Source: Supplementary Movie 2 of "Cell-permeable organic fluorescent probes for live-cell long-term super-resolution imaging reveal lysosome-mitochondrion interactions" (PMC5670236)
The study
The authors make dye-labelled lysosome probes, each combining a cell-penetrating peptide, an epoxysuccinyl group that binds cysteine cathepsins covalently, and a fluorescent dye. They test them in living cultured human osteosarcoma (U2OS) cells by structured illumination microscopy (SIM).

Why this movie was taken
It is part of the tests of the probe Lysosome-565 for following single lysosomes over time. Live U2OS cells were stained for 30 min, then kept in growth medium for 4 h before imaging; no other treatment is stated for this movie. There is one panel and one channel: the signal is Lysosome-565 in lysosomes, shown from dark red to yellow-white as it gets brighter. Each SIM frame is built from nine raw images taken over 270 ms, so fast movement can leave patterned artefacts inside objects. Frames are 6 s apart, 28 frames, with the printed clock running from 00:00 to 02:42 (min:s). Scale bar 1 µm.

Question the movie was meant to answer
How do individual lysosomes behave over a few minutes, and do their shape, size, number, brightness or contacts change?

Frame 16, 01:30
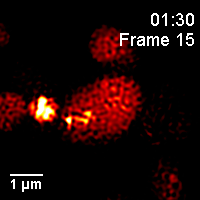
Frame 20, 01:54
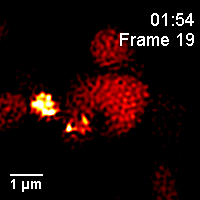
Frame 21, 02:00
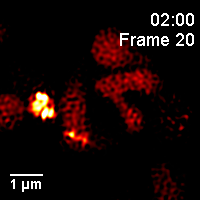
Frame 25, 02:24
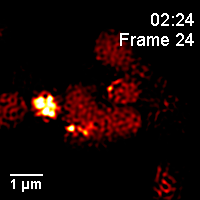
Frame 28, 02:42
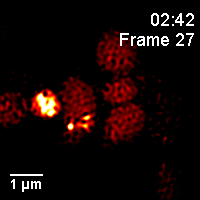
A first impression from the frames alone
Sizes suggest division with membrane area kept but about 40% of lumen volume lost. Frames show: a nearly round body about 2.3 µm across is replaced by bodies of about 1 by 2, 1.2 and 1 µm. Rough estimate of mine: with simple ellipsoids, taking the short axis at 01:18 as about 1.9 µm, volume falls from about 4.4 to 2.5 µm³ while surface stays near 13 µm². Established geometry: a near-sphere cannot be cut into three near-spheres without extra membrane or lost volume. Inference: the lysosome may expel water and ions before or during division, making membrane slack enough to indent and neck. This would link the cavity, the neck and the drop in visible label to one cause. Unseen depth and out-of-focus material could explain the mismatch instead.

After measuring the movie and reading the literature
Lysosome splits in three; volume loss unproven
In one lysosome filmed splitting into three, the pieces cover the same image area as the parent, so a round-body formula gives about 40% less volume; but the same formula swings about as much while that lysosome is still whole, so real fluid loss is not shown.

The tests that would decide this, a z-stack and a membrane marker, do not exist for this movie, and the size mismatch did not repeat in the only other division I could measure (0 of 1). What follows concerns one event.

One large lysosome in a U2OS cell becomes three smaller ones. The first reader noted that total surface looks unchanged while total volume falls about 40%, and suggested water is expelled before division.

The arithmetic is right. The parent at 01:18 covers 3.12 µm², the three products 3.13-3.27 µm². Treated as ellipsoids, surface stays near 11.6 µm² and volume drops from 3.6 to about 2.1 µm³. Losses of 42-49% appear at 4 of 4 thresholds; area holds within 3% at 3 of 4 and falls 11% at the strictest. Two undivided neighbours shrink 0-24% depending on frame, so 30-40% remains.

Only projected area was measured; surface and volume assume each body is as deep as it is narrow. The movie tests that once. Between 00:12 and 00:18 the undivided lysosome elongates and its nominal volume jumps 59% in six seconds with no visible partner, then falls 36% by 01:18 without dividing. At the jump, area grows 42% and core brightness falls 23%, like similar content spread wider and thinner. An unseen fusion followed by real shrinkage is possible and would weaken this test. A depth error of 1.7-fold removes the gap; simulated ellipsoids with three unequal axes reach that, solids of revolution do not exceed their true volume. Signal dips and partly returns during division (537, 322, 402), suggesting excursions out of focus.

Label does not decide the matter: final signal (0.64) lies between the two fading references (0.59, 0.68). That removes the 'drop in label' as support, and fits both water loss and no loss. The diffuse interior shows no sign of concentration.

Movie 1 cuts both ways. Its visible fusion keeps nominal volume, so the formula can work. Its fission loses 4-20% of volume and 12-14% of area, cutting off only a small piece.

The paper reports the split into three 'with distinct sizes' (Supplementary Fig. 7); I found no volume measurement in the passages read. That fluid must leave before lysosomes divide is already stated in a review, with macropinosome and yeast support. Total lysosome volume stays constant when number changes under PIKfyve block.

Verdict: the mismatch is real in projection, its cause is untested, and the principle is known. Unmeasured depth is likelier (about 60%) than real deflation (about 25%).

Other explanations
1. True loss of water and ions before or during division, about 25% (lowered because it did not repeat, 0 of 1). Untested: no volume dye, membrane marker or transport block.
- For: nominal loss 41% (30-40% after controls) with area kept. If the parent really were near-spherical, geometry demands lost volume or added membrane. Solute and water exit before lysosome fission is the accepted model.
- Against: depth unknown. Label is kept after fading correction, which fits water loss with label retained but equally no loss. Diffuse core brightness shows no concentration of label: frame 14 to 28, 174 to about 106 (0.61) against neighbours 0.64-0.66; about 1.7-fold concentration is expected if SIM sectioned thinner than the bodies (weak, since full-depth signal would hide it).

2. Product material outside the plane or passed to another body at the end, about 10%.
- For: side fragment and faint streak near the upper neighbour, frames 20-25; the frame 21 dip.
- Against: final label 0.64 lies between the two fading references, 0.59 and 0.68. Against the upper neighbour alone about 5% is missing, against the left alone none; the left reference is noisy.

3. Shrinkage from fading, threshold or focus alone, about 5%. Controls shrink 0-24% by frame, less than the lysosome, with relative thresholds.

4. Membrane added by unseen fusion during frames 14-28: untestable without a membrane marker. An out-of-focus fusion at frame 4 is possible (the paper calls this body a hybrid organelle) but would not change frames 14-28.

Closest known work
Nearest: PMC9559593 (opened), review of lysosomal solute and water transport. Same: to accommodate surface-to-volume changes, solute/water extrusion 'must be executed prior to membrane fission'. Differs: a general model, no single-event size measurement in the passages read. What is left as new: only a nominal size balance for one spontaneous three-way lysosome split, not a demonstrated volume loss.

PMC9203271 (opened). Same: vesicle volume loss needs transmembrane water flux by geometry; macropinosomes shrink via Na+ and Cl- exit, concentrate dextran about 50%, and shrinkage helps budding. Differs: macrophage macropinosomes, budding rather than three-way splitting.

PMC9282455 (opened). Same: in yeast vacuoles 'a decrease in lumenal volume is also necessary' for constriction, and hypertonic water efflux promotes fission. Differs: yeast, imposed stress.

PMC8610251 (opened). Lysosome coalescence under PIKfyve block leaves total lysosome volume unchanged in 3D stacks. It bears against a large volume cost of changing lysosome number, but per cell, not per event.

PMC10803372 (opened): PIKfyve and p38 in endolysosome fission and volume control; mechanism only.

PMC10972560 (search result only): yeast vacuolar fission and lipids. Freeman 2020 (Science) seen only as a citation.

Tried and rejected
- Fixed-ceiling segmentation merged touching products; replaced by watershed with object-relative thresholds.
- First neighbour measurement was cut by the timestamp mask and gave false shrinkage; repeated with text filled in, still noisy.
- Loss of visible label as evidence for volume loss: rejected, because fading of neighbours accounts for it.
- Left neighbour as size control: rejected because the image edge cuts it; used only for brightness.
- Movie 1 masks that leaked into neighbours (frames 1, 18, 24, and frame 4 at 0.35) not used.
- Searches for a direct size balance through single lysosome fissions found none.
- Could not be run: z-stack depth, membrane marker, inert volume dye, channel or PIKfyve block.

